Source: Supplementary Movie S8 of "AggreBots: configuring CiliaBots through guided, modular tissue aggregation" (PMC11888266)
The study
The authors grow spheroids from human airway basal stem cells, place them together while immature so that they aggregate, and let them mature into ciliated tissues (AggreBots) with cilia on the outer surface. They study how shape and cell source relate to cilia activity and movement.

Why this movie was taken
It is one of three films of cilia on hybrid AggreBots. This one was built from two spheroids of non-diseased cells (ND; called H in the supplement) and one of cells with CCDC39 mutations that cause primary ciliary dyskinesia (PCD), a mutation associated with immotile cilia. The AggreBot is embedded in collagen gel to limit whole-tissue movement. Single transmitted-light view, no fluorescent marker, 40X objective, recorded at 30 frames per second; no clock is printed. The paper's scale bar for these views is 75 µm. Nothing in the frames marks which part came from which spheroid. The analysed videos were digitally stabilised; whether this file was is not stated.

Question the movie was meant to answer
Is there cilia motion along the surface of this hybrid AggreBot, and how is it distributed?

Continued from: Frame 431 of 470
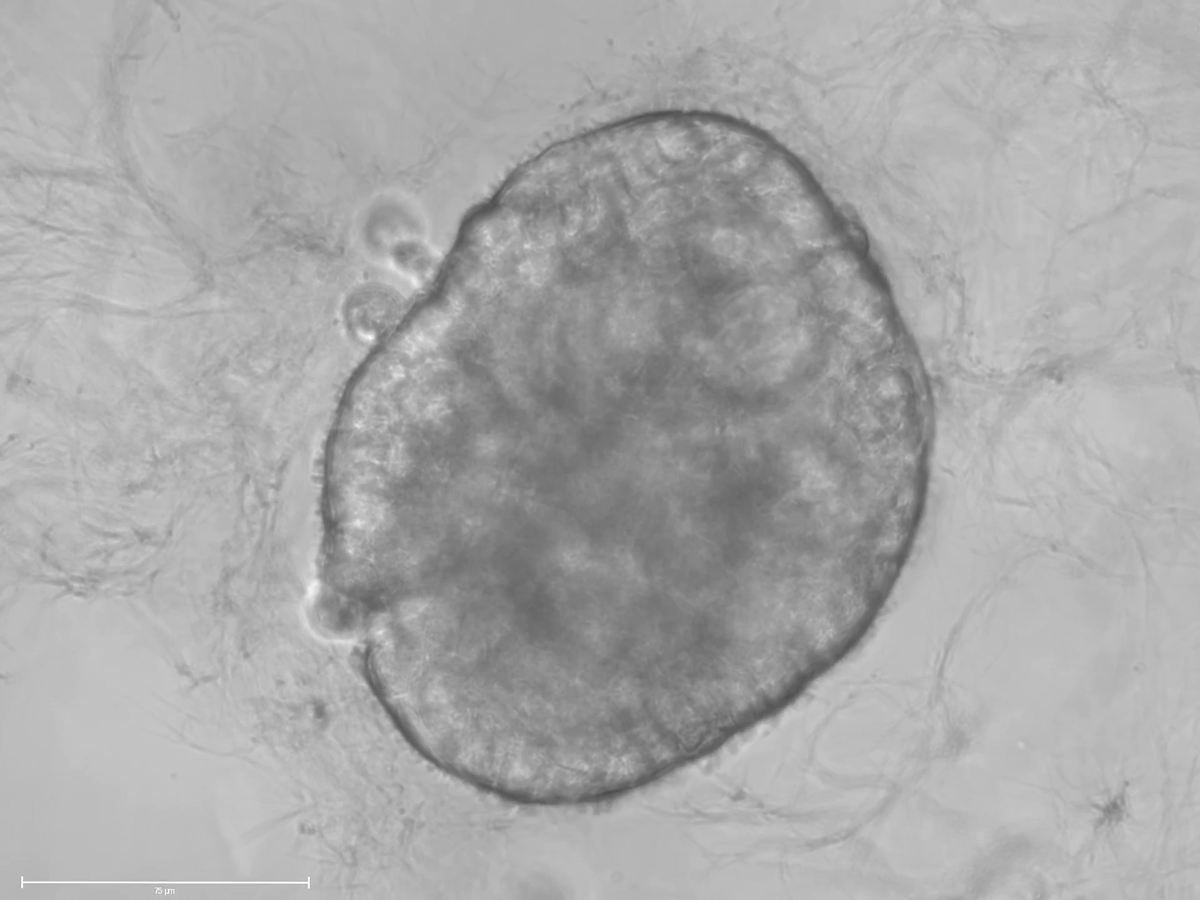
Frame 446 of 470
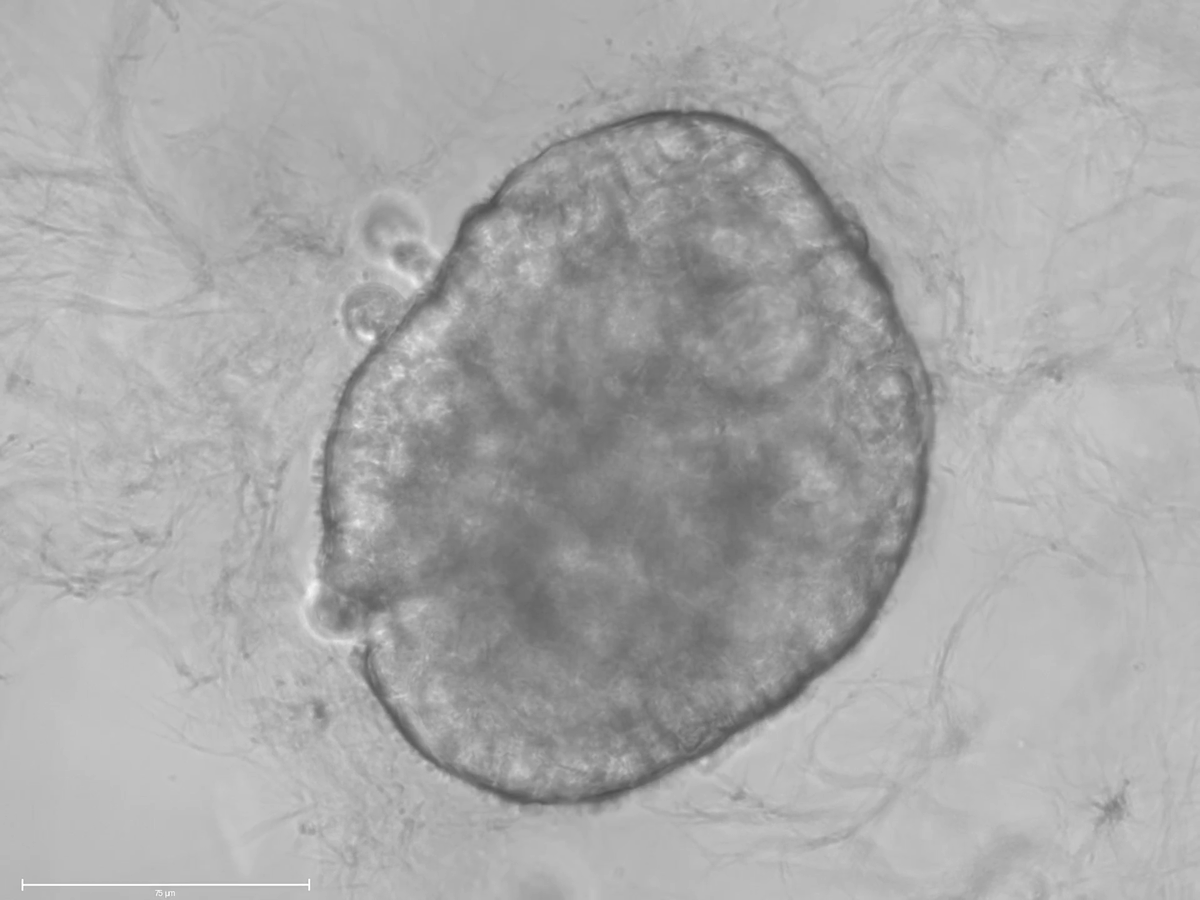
The AggreBot sustains its surface beating for another 0.5 s, about 14.8 s in all, with no pause, spread or new site. Near the top of the body, the tuft that had dropped against the edge stands up again as the interval opens, about a quarter of a second after its last upright posture, completing a cycle. Other tufts along the upper, ringed-cluster and lower edges continue to sweep.

The scale bar shifts by roughly 0.6 µm against the tissue, while the body and even distant collagen fibres keep their relative positions. Cilia pushing the AggreBot through its gel should displace it relative to those fibres, so the corrected motion more probably came from the stage or camera. The gel is resisting the propulsive force of a surface that is plainly beating.

The pale rounded patch keeps rearranging within its rim. The projections on the notched flank change no more than the tissue behind them, so stillness there persists, and ND and CCDC39-mutant territory can be guessed from it but not assigned.

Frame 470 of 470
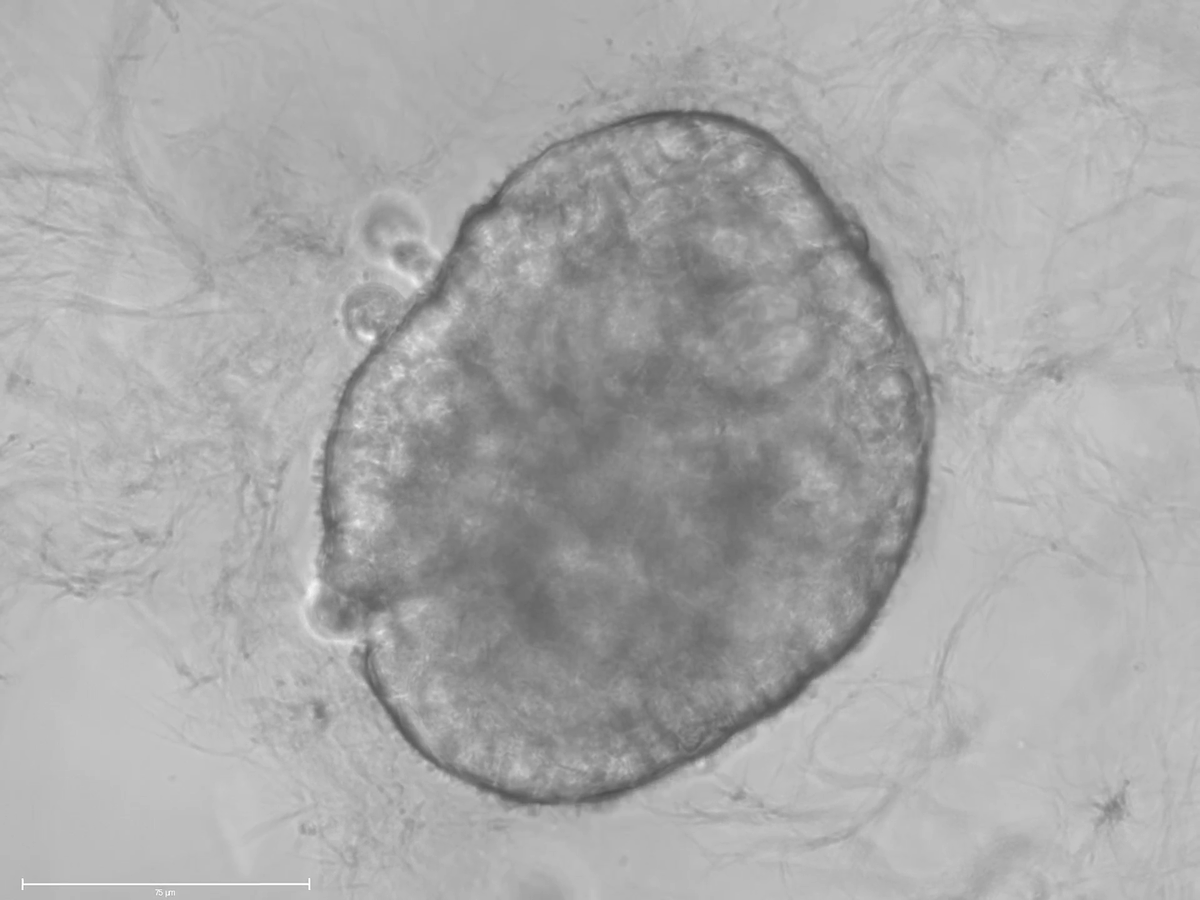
The AggreBot's cilia beat to the end of the recording, about 15.6 s in all, with no pause or decline. Tufts at the top of the body still repeat about four to five times per second, and the pale patch and dimmer area deeper in keep rhythms close to four.

Taken together, the movie shows ciliary beating along about 70% of the outer edge in view, from the upper flank over the top, past the ringed cluster and along the lower flank. The remaining 30%, on the notched flank, stays still although cilia-like tufts stand on part of it. Two ND spheroids and one PCD spheroid could leave just such a division, with normal cilia on two thirds of the surface and CCDC39-mutant cilia, built but nearly motionless, on the rest. Immature or damaged ND cells could also be quiet, and one focal plane samples only one outline, so a cell-source label is still needed.

Neighbouring tufts mostly lose step within about 3–8 µm, roughly one cell, so strokes are organised locally and no wave spans the edge. The beating did not shift the body relative to its gel.

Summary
The AggreBot is a fused airway epithelium with its ciliated face turned toward collagen. In airway cells generally, dynein bends each cilium several to more than ten times per second, and CCDC39 helps set the repeat that docks inner dynein arms and nexin links. Cells lacking it still build cilia, which hardly move or make stiff, small strokes (PMC11274998).

From the first 0.1 s to the end at about 15.6 s, rooted tufts beat along the upper flank, the top of the body, the flank beside the ringed cluster and the lower flank, mostly three to five and a half times per second. The beating neither spread nor declined. The flank carrying the notch and the rounded cells stayed still, although short cilia-like projections stand on part of it. A pale rounded patch and a dimmer area deeper in also cycled at about four per second, probably as cilia seen face-on or lining small cavities. The body kept its place among the collagen fibres, so the gel resisted this beating.

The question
Yes: cilia beat along the outer surface, and they do so unevenly. About 70% of the outline in view is active, with short gaps, and about 30%, one continuous flank, is quiet. Motion just outside the quiet edge is about a fifth of that along the active edge, and the two edges are similarly sharp, so focus or registration does not explain the contrast. Frames 154–157 and 424–433 show it best. The share matches two ND spheroids to one PCD spheroid. In the companion films the active share was roughly 40–50% for one ND and one PCD spheroid, and about 31% for one ND and two PCD. That trend supports reading quiet edge as PCD territory, but each film shows one tissue in one plane without a cell label. Thirty images per second resolve these rhythms, although motion much faster than this could be missed or misread.

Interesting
1. The quiet flank carries projections about 2 µm tall whose position varies by no more than about 0.05 µm, while the tips of several beating tufts swing by more than 1 µm. They may be CCDC39-mutant cilia that are built but nearly immotile. Confidence is moderate for cilia and for genotype. Labelling one cell source before fusion, then staining acetylated tubulin on the filmed tissue, would test this.

2. Tufts keep individual rates, for example about 4.7 and 3.9 beats per second some 25 µm apart, and mostly lose step within 3–8 µm. Coordination therefore seems to stop at about one cell, and propulsion may come from many poorly coordinated cells. Confidence is moderate, because crossing strokes also reduce apparent synchrony. Faster imaging with phase maps and beads to map flow would test it.

3. The pale patch, about 25–30 µm across, and the dimmer area may be ciliated cavities. Cilia trapped inside would add little to propulsion. I am fairly confident that their rhythmic motion is ciliary, but unsure it is enclosed. Optical sections with cilia and apical-junction staining would show which way the cilia face.

